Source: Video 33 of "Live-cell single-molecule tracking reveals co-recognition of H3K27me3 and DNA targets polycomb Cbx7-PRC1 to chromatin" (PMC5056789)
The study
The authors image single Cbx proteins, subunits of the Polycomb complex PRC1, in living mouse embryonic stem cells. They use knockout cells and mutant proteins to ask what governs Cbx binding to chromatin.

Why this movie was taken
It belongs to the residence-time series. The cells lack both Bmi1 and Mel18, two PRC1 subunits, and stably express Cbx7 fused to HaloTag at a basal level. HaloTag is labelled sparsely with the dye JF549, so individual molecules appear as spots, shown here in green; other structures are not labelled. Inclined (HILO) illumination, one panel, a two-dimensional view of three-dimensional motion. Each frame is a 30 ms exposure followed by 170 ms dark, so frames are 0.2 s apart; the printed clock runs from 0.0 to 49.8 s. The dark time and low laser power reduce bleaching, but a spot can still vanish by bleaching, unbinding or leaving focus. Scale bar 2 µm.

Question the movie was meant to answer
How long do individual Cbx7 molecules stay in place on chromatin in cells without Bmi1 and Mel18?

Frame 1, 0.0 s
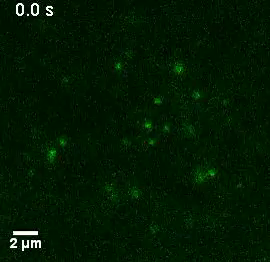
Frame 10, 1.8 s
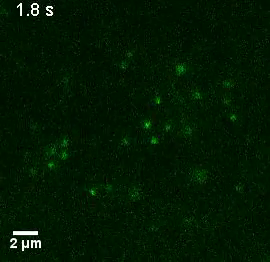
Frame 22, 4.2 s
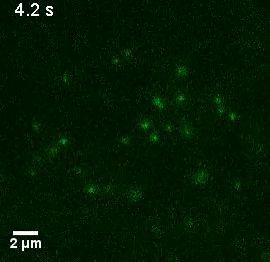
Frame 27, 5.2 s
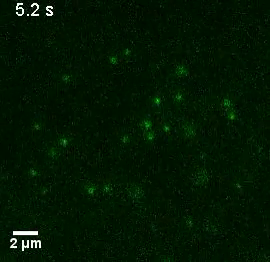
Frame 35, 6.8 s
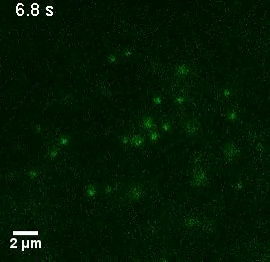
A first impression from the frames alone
An upper-left chromatin site empties for about 12 s and is then occupied again in the same place for most of the movie. Seen: a faint Cbx7 sits here at 0.0, 4.2 and 5.2 s and is lost after 6.6 s. The sheets show no lasting spot here from 7.0 s to about 17 s, although passing spots turn up 1 µm or more away. From about 18.8 s a haze or spot lies within roughly 0.3 µm of the original position in almost every sampled view until it is lost by 47.8 s. It changes between compact (40.4-46.8 s) and very broad (27.0 s). The notes treat these as separate events. Inference: the site may be a preferred, perhaps H3K27me3-rich, location that captures Cbx7 repeatedly even without Bmi1 and Mel18. One molecule leaving and re-entering focus, or a dye in a dark state, could look the same.

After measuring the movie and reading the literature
Refilled Polycomb site is mostly a drifting neighbour
In one nucleus a spot of the Polycomb protein Cbx7 vanishes and light returns near the same place about 13 seconds later, but most of the returning light is a second spot about half a micrometre away that nuclear drift carries over the old position, and one movie cannot show that the site itself is special.

What could not be tested comes first: the cause. The movie has no H3K27me3 or Polycomb-body marker, no depth information and one dye. The one available test of a preferred site is weak and partly against my reading in this movie.

A first look suggested that one spot in this nucleus loses its Cbx7, stays empty for some 12 s, and recaptures Cbx7 at the same place for most of the movie. The first half holds. A spot (E1) is present from the start and disappears between two frames at 6.6-6.8 s; the place then reads background until about 19.6 s, apart from brief crossings.

The second half does not hold as stated. Two spots return. E2 appears at frame 99 just above the old position and is followed to frame 152. E3 appears at frame 115 just below it and lasts to frame 239. In all 36 matched frames they are at least 0.53 µm apart, and two-spot fits are strongly preferred. Their overlap explains the broad spot at 27 s.

The nucleus also moves, by about 0.30-0.47 µm at this site. With the site's own tracks left out, E2 lies 0.14-0.32 µm from E1, while E3 lies 0.45-0.61 µm away, whichever drift model is used. E3 also wanders about 0.5 µm and doubles in brightness late on, so it may not be one molecule. The long occupation after 31 s is therefore a neighbour crossing the old image coordinate. About 10 s of nearby return remains, at one site in one cell.

Is that return special? New tracks settled within 0.32 µm of a departure, after at least 3 s of emptiness, in 3 of 27 cases here, against 0.7-1.0 for shifted positions (p=0.032 or 0.086). In five other movies it was 3 of 89 against about 4.7 expected. A threefold excess in this movie would be found only about one time in three. A looser count suggested strong hotspots in all five movies tested; it did not require emptiness, and broken tracks probably inflate it, though I did not measure by how much.

A preferred site is thus not supported and not excluded. A long dark state or refocusing could also join E1 to E2. The paper passages searched, Figs 4 and 5 with their supplements, and supplements 2 and 3 pool dwell times and do not show revisits. The nearest known result is clustered Sox2 binding in ES nuclei.

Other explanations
1. Preferred Cbx7 capture site. For: E1-E2 close in all drift models; slight excess in V33 (3 of 27, p=0.032 or 0.086). Against: E3 is elsewhere; no excess in V26, V32, V28, V29, V39; no mark imaged. About 15-20%.
2. One dye in a dark state, E1 = E2. For: single-frame loss, closeness. Against: 12.8 s would be a long dark period; untested here. About 10%; cannot explain E2 and E3 together.
3. One molecule leaving and re-entering focus. For: E2 appears over a few frames with dim signal at f100. Against: E1 is lost in one frame without broadening. About 10%.
4. Continuous dim signal between 7 and 18 s: excluded at the level of this trace.
5. Repeated or spliced frames: none found.

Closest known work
Nearest: PMC4381973 (opened by passages). Sox2 stable binding sites cluster in 3D in living ES nuclei, and arrival times within clusters are counted. Same: repeated single-molecule binding in one neighbourhood. Differs: thousands of sites, 3D, H2B control, another protein. What is left as new here: only one Cbx7 return within about 0.14-0.32 µm without Bmi1/Mel18, not shown to exceed chance.
PMC7873255 (opened by passages): PRC1 and CBX7 tracking in ES cells, low target occupancy, about 100 Polycomb bodies, RING1B there by FRAP; no single-site revisits in the passages read.
PMC5970213 (opened by passages): Cbx7 search time about 64 s, a population estimate.
PMC11301680 (opened by passages): TMR photoswitches, JFX650 does not; no JF549 data in the passages read.

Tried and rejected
A first revisit test on all track pairs gave a large excess in all five movies tested (e.g. V33 29 pairs against 5.3; V26 59 against 7.5; V29 17 against 2.1). This goes against my reading; I set it aside because it did not require the site to be empty between tracks, so a dim spot broken into several tracks counts as revisits. I did not measure what share of the excess is broken tracks. Requiring >=3 s of measured emptiness left 3 of 27 in V33 and no excess elsewhere. The strict test does recover the site under study. Only one emptiness threshold and one radius were tried in it. Whole-image correlation gave only coarse drift. V39 (chromodomain and ATL motif deleted) was opened as a low-binding control but is not binding-free. Drift was fitted as affine with three time resolutions and as local translation with two radii; the tightest local fit (6 tracks) widens E1-E2 to 0.30 µm and lowers E1-E3 to 0.51 µm.

